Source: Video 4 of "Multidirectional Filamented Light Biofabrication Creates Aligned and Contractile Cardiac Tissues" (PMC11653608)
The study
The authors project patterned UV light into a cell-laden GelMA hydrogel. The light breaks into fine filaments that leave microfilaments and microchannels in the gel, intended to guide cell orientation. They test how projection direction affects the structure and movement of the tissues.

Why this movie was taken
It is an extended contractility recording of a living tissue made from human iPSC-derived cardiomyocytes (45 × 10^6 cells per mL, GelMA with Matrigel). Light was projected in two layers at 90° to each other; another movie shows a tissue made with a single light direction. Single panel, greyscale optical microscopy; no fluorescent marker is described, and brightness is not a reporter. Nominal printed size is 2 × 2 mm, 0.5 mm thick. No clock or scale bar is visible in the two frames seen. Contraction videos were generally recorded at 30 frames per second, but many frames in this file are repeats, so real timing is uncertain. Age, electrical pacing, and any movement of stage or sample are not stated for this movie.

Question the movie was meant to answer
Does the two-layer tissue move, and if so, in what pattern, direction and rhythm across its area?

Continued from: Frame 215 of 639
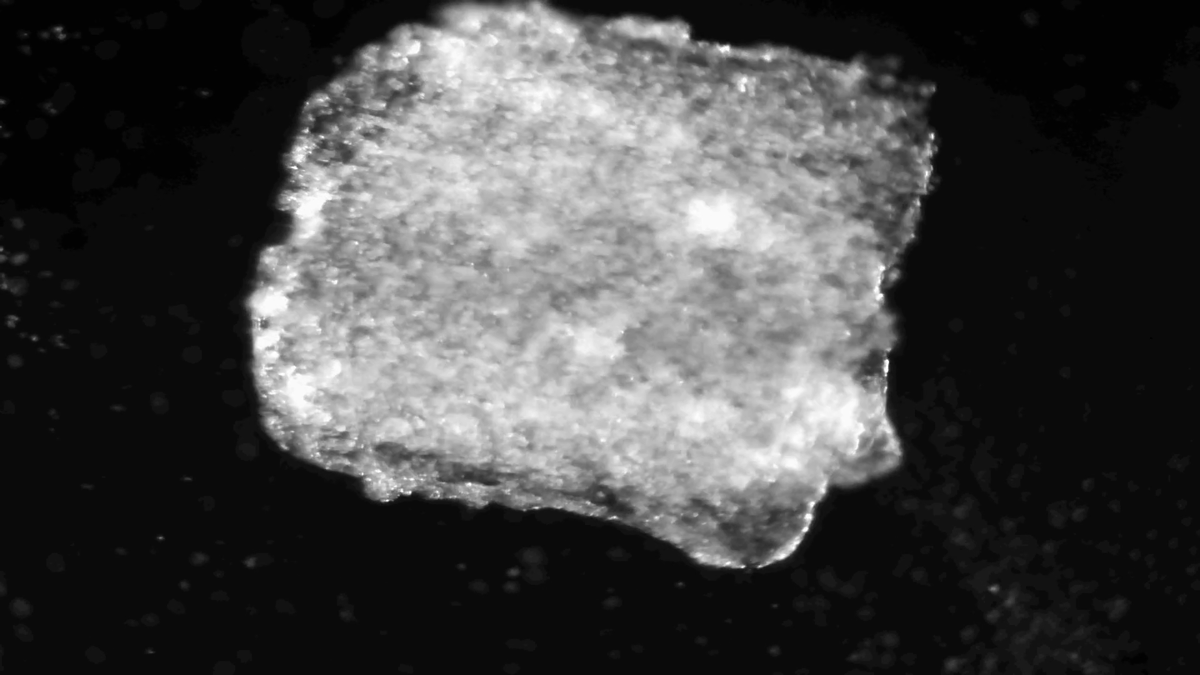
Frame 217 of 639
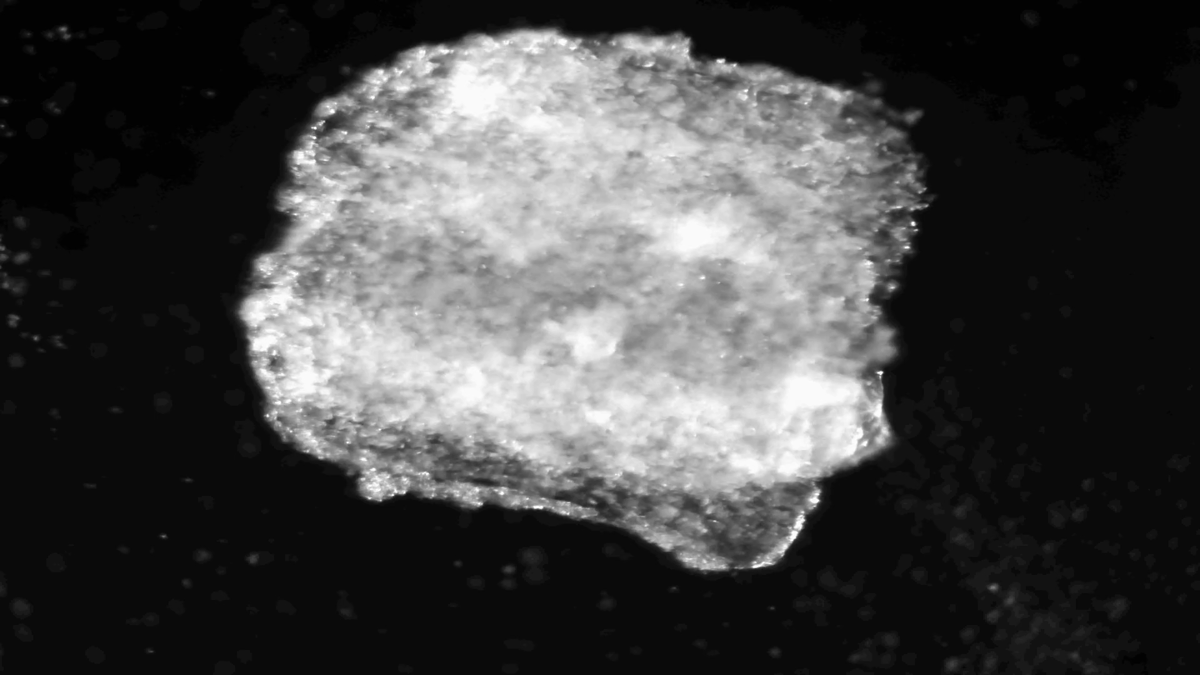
The fourth beat spreads from its lower-edge start to the whole sheet, so the sequence seen in beat three recurs: the lower rim gathers first, then the upper margin pulls in. The cardiomyocytes are probably near their calcium peak, with many cross-bridges pulling. The upper margin moves inward, its sharp corner rounds off and the flap tucks further. The outline narrows about 4% across the grain. Its greatest length barely changes, but the upper margin shortens by about 2% along the grain while the lower rim stays gathered.

The two interior patches converge by roughly 13%, and bright bands again flank a darker middle, so arching remains the better reading. The side margin above the flap, a thin rim before, now shows a broader speckled fringe, as if it tilts or curls into view.

Nearly all this movement comes in one file frame, after which the posture holds or repeats. The upper margin's lag is therefore brief, fitting rapid coupled excitation, but it still cannot separate conduction from slower bending. Relaxation has not begun.

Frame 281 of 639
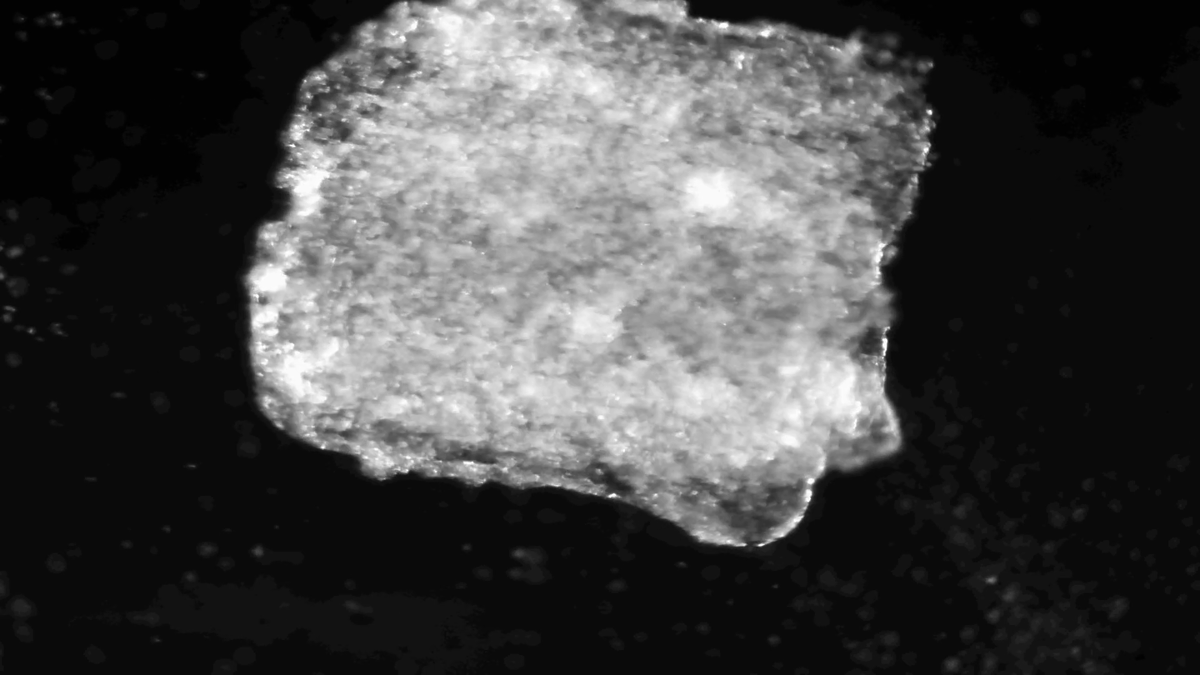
The tissue completes its fourth relaxation, rests, and starts a fifth beat. It first stays near peak, then lengthens quickly with a small final recovery, as expected when calcium falls and cross-bridges detach. The interior patches separate by roughly a fifth, the bright bands even out, and the lower rim follows the upper margin's outward travel, again fitting an arched sheet flattening or rocking back. The slab then holds still for at least a third of the cycle, so diastole looks quiescent everywhere visible.

The new beat opens as the last two did: the lower corner and lobe gather inward, the flap tucks, and the dark band broadens while the upper margin stays near rest. Three successive onset intervals of about 66 file frames, within sampling, make a steady rhythm likely, whether intrinsic or paced.

At rest the highest part of the upper margin reaches the field edge, so my earlier outline-narrowing percentages may be underestimates.

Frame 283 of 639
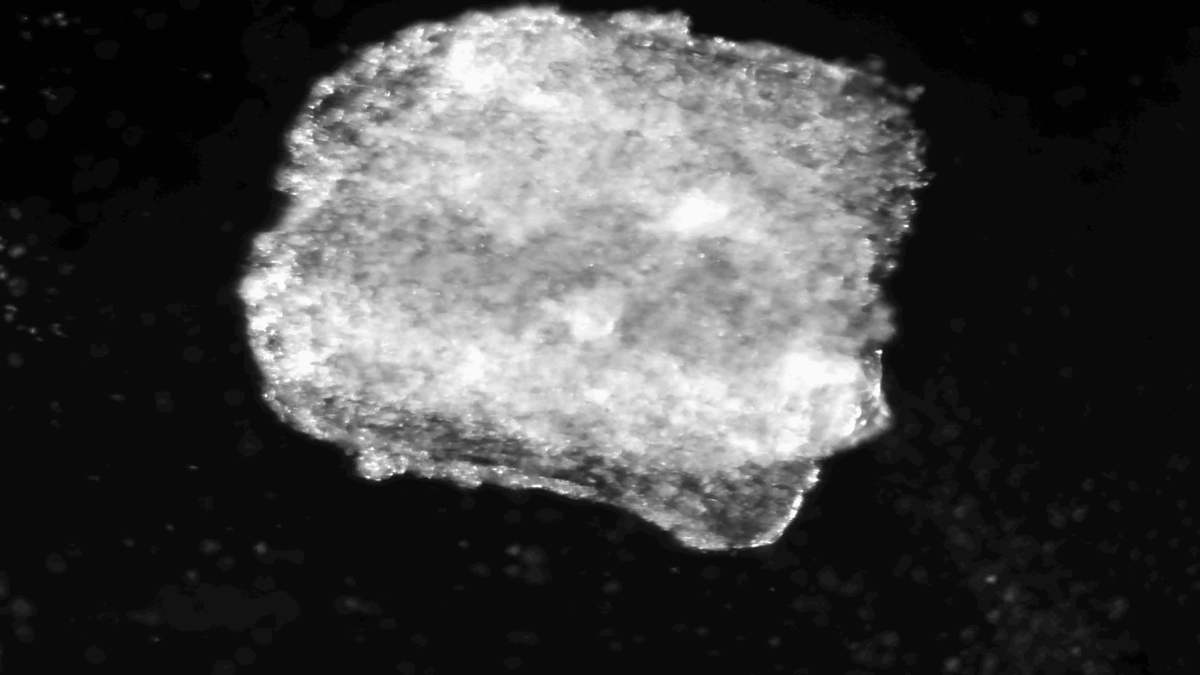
The fifth beat passes from its lower-edge opening to the whole sheet, with the same order as beats three and four. The cardiomyocytes are probably near peak force, with calcium high and many cross-bridges pulling. The upper margin, still near rest a moment ago, draws inward and now sits wholly inside the field. Its sharp corner retreats, and the flap tucks toward the body. Along the grain the upper and lower margins are about 2-3% short while the middle has barely changed, so the sheet's greatest length stays nearly constant. The sheet also shifts a little along the grain, away from the flap.

The two interior patches converge by roughly 15%, close to the previous two beats, so this coarse measure shows no fatigue or alternating strong and weak beats. The bright flanking bands, broader dark strip by the lower rim and speckled side fringe all return, again fitting arching or tilt.

Three beats now match closely at postures 66 file frames apart, strengthening the case for a regular rhythm. They cannot distinguish pacing from intrinsic activity, nor assign the bending to either layer. Relaxation has not begun.

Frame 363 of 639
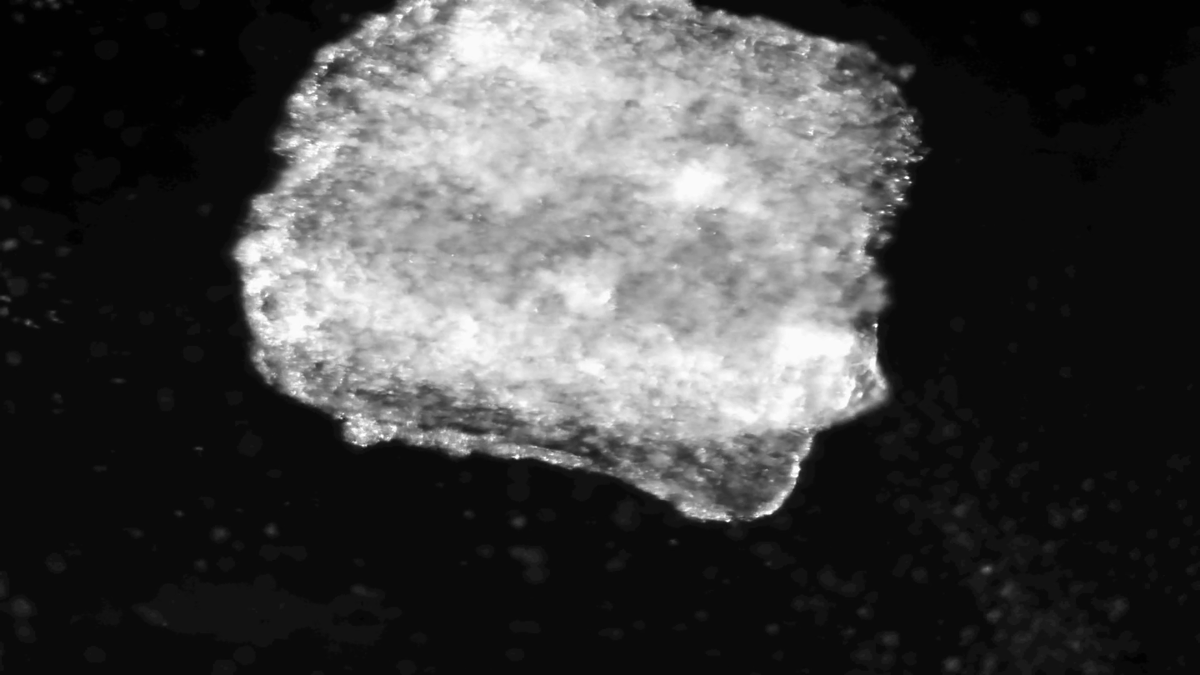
The tissue finishes its fifth beat, rests, then fires a sixth, and is still contracted at the end. As cross-bridges probably detach, the fifth contraction gives way to full length: the two interior patches separate by about a fifth and the bright bands even out. The slab then holds still in diastole. The sixth contraction again opens at the lower rim, brings the patches together by a similar amount and restores the bands and dark strip, on schedule with a cycle of about 66 file frames, so neither its strength nor its rhythm visibly falters.

The one-way displacement also continues. Each beat so far has left the whole sheet, lower rim included, farther in the upper margin's direction, by about 2-3% of its width at first and about 4% recently, while some specks stay fixed and others move less. This happens during beats, not diastole, so an unevenly arching tissue may be ratcheting over the dish, though fluid motion could contribute. Some lower-rim motion I called rocking back is therefore probably travel that is not reversed.

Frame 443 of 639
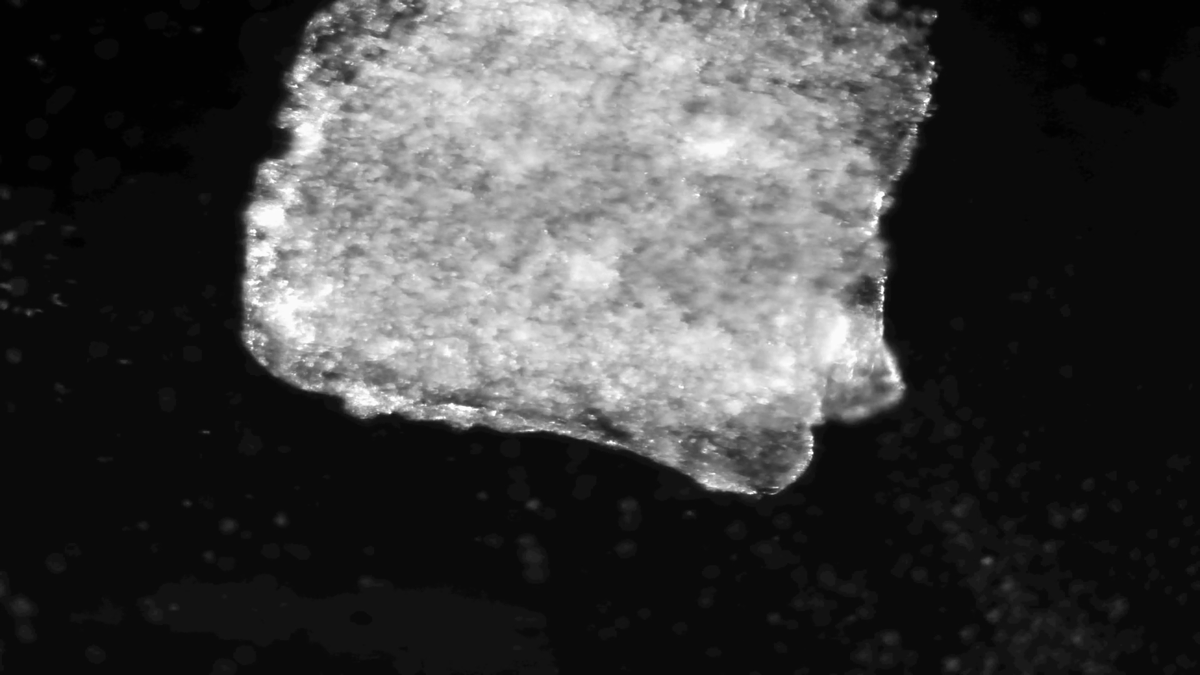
The tissue relaxes from its sixth beat, rests through a still diastole, then completes a seventh contraction and is extended again at the end. In each relaxation the interior patches separate by nearly a fifth, the bright bands even out and the flap swings open, as expected when falling calcium releases cross-bridges and strained gel recoils. The seventh beat arrives on the 66-frame schedule with similar strength, so neither fatigue nor alternation is visible.

The one-way travel repeats, with the whole sheet ending roughly 2-3% of its width farther in the upper margin's direction at matched contracted and matched relaxed postures. It stays put in diastole but slides while still contracted, with its patches moving together rather than separating. This refines the ratcheting idea: an arched sheet probably has less or uneven contact with the dish, so it slips before flattening. Debris moves less, though its small shift in places means fluid or sample motion may still contribute.

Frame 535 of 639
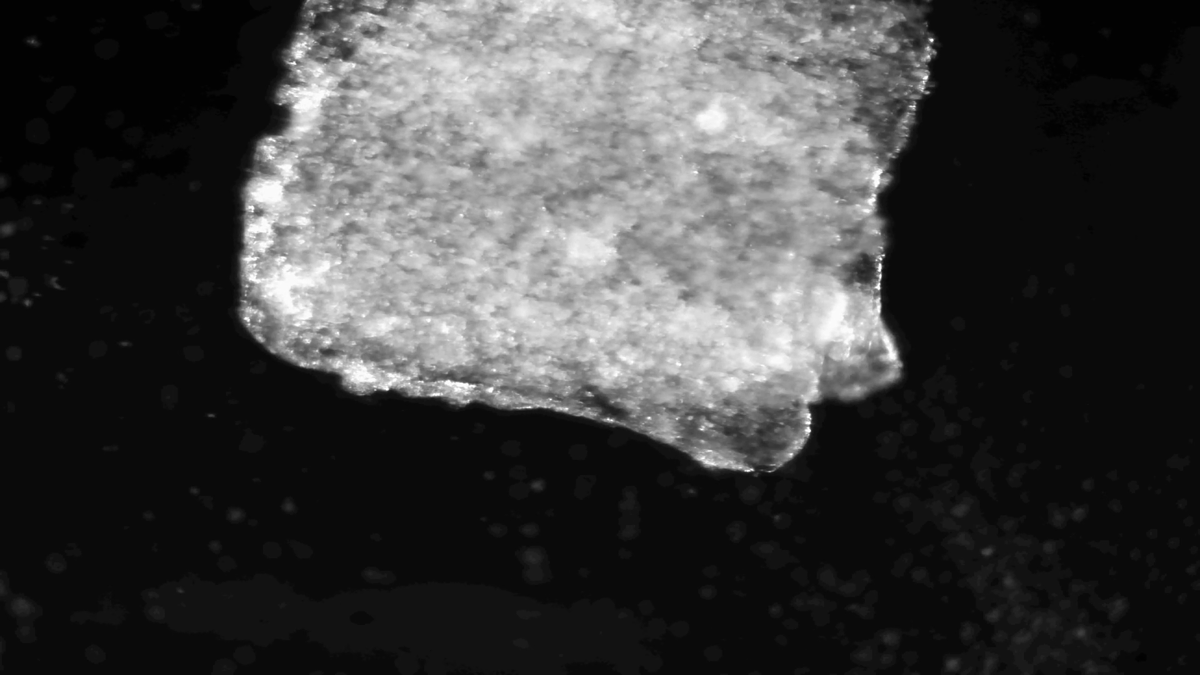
The tissue holds still in diastole, fires an eighth beat close to the expected 66-frame schedule, and returns to a still diastole. The contraction draws the interior patches together by roughly a fifth and restores the bright bands, dark strip and tucked flap. Its cardiomyocytes therefore still pull with similar strength, without visible fatigue or a separately beating region.

The relaxed sheet ends about 4% of its width farther in the upper margin's direction. The lower lobe and both patches travel almost equally, so this is translation, not residual shortening. The lower rim has moved little when the sheet is contracted; most travel follows, before diastole returns. That supports slipping from the contracted, arched posture through relaxation, probably because contact with the dish is uneven.

Some debris stays fixed, arguing against whole-sample motion, while other specks drift the same way by about half as much or more. Fluid stirred by the beat may therefore help carry the tissue. The upper margin now lies beyond the field, so outline narrowing can no longer be measured at rest.

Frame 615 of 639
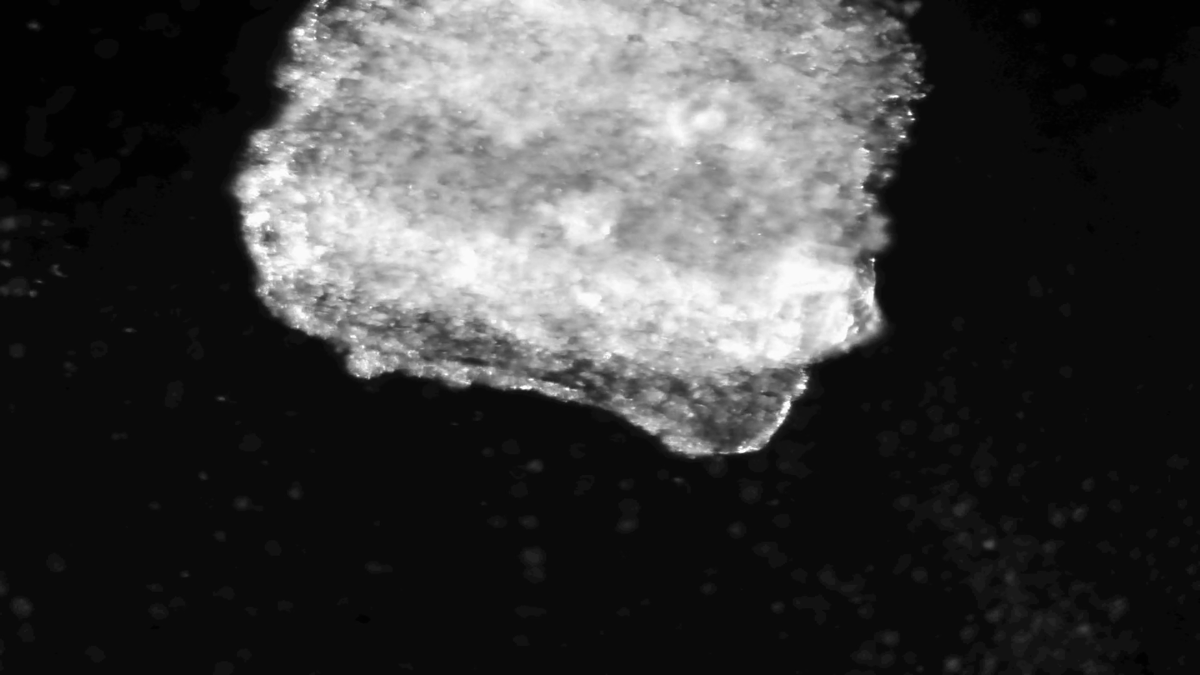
The tissue completes a ninth beat, rests in a still diastole, then fires a tenth that is still contracted at the end. Both beats meet the 66-frame schedule and again open at the lower rim, with the interior patches drawing about a quarter closer across the grain each time. The cardiomyocytes therefore keep their strength and rhythm over ten beats, though intrinsic pacing and external stimulation remain indistinguishable.

In the tenth contraction the two patches move toward each other from opposite sides, while the lower rim scarcely moves across the grain. The strip between the lower patch and that rim lengthens and darkens in view. Uniform in-plane shortening would not lengthen it, so the middle probably arches and tilts this strip, although passive stretching by stronger neighbouring muscle is also possible.

The sheet travels another 4% or so of its width in the same direction. This begins during early relaxation, while the bright bands persist, and ends before diastole. Some debris stays fixed, again favouring slip over stage movement.

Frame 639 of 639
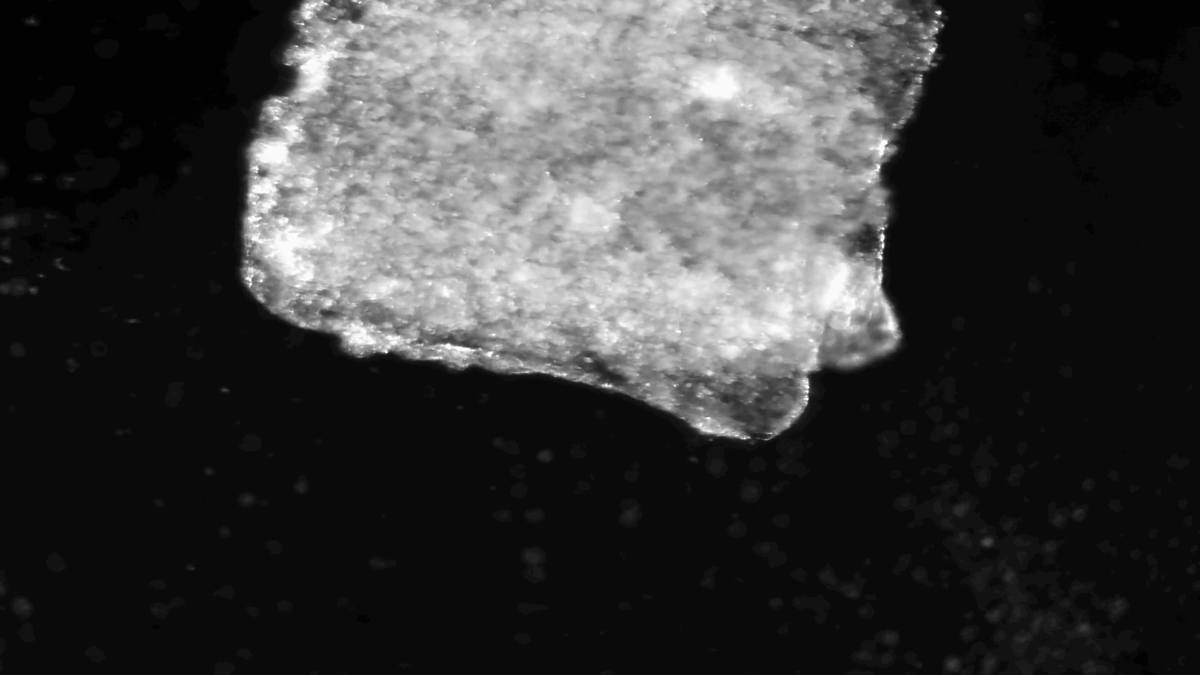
The tissue holds its tenth contraction, then relaxes. Calcium is probably falling in its cardiomyocytes, so cross-bridges detach and strained gel and sarcomeres recoil. After a near-still hold, most of the recovery comes quickly and then slows. The two interior patches separate by about a fifth, the bright bands even out, the side fringe thins to a rim and the flap swings open.

The strip beside the lower rim shortens and brightens while the rest extends, because the rim moves toward a nearly stationary lower patch. The lobe also spreads along the grain toward the flap. This again fits an arched sheet flattening better than uniform lengthening, although slip may contribute; without a matched later posture, the two cannot be separated here.

The movie ends near rest, before an eleventh beat would be due. It shows regular, whole-tissue beating, shortening on both axes but more across the grain, probable bending, and net travel. It does not show whether the rhythm is paced, or which pull comes from which layer.

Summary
In this sheet of human iPSC-derived cardiomyocytes in GelMA-Matrigel, calcium probably triggers myosin to pull on actin in each beat, and its removal lets gel and sarcomeres recoil. Gap junctions probably spread excitation. The tissue beats ten times, with onsets about 66-68 file frames apart throughout; true time is unknown.

In the first beat both margins shorten together, the upper half and the lower corner sliding opposite ways along the grain (frame 15). From the second beat on, the lower rim gathers first and the upper margin follows within a few frames. At the peak the margins are typically 3-5% shorter along the grain, the middle hardly at all, and the sheet is 6-7% narrower across it. Interior patches converge by about a quarter across the grain and bright bands flank a darker middle (frame 363), so the sheet probably arches. In the second and third beats the lower rim also releases first. A still diastole follows every relaxation before the last, and strength does not visibly fade.

By frame 639 the sheet has travelled about a third of its width toward its upper margin, a few percent per beat, starting with the first.

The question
The movie answers mostly. Movement is clear: the whole tissue contracts and relaxes repeatedly, with no separately beating patch. Rhythm is regular in file frames, but the authors' flow movie of the same tissue spreads a cycle over about 75 frames, so frames are not a reliable clock, and pacing is unstated. Shortening occurs on both axes, first along the grain at the margins and then more strongly across it (149-151, 215-217, 281-283). The authors' caption calls this tissue twisting; the opposite sliding that opens the first beat fits that, but out-of-plane twist cannot be measured from above. Bending or tilt probably contributes, so apparent shortening is not a pure strain. The single-direction tissue, in its own movie, beats regularly without net travel, but it differs in shape, so the comparison does not prove that two layers cause this pattern. Which layer pulls along which axis needs depth-resolved data.

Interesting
1. The sheet shortens along the grain at its margins and across the grain through its body. Two crossed layers could do this, or one bending sheet. The two-axis motion is clear, arching probable, the cause a guess. Side-view imaging and depth-resolved sarcomere staining would test it.

2. The lower edge leads in beats two to ten but not in the first, and in the second and third beats it also relaxes first. Earlier activation would explain both ends of the sequence; a thinner edge yielding and recoiling first remains possible. Fast calcium or voltage imaging, with contraction blocked by blebbistatin, would separate conduction from mechanics.

3. The tissue travels one way. Uneven arching and contact could ratchet it over the dish, or stirred fluid could carry it. Many specks stay fixed, some beside the tissue twitch with the beats and shift only slightly, and others drift in steps with the beats, so a rigid stage shift does not explain the travel. Travel in the field is certain, self-propulsion only possible. Dish-fixed marks, flow beads and a blebbistatin control would test it.

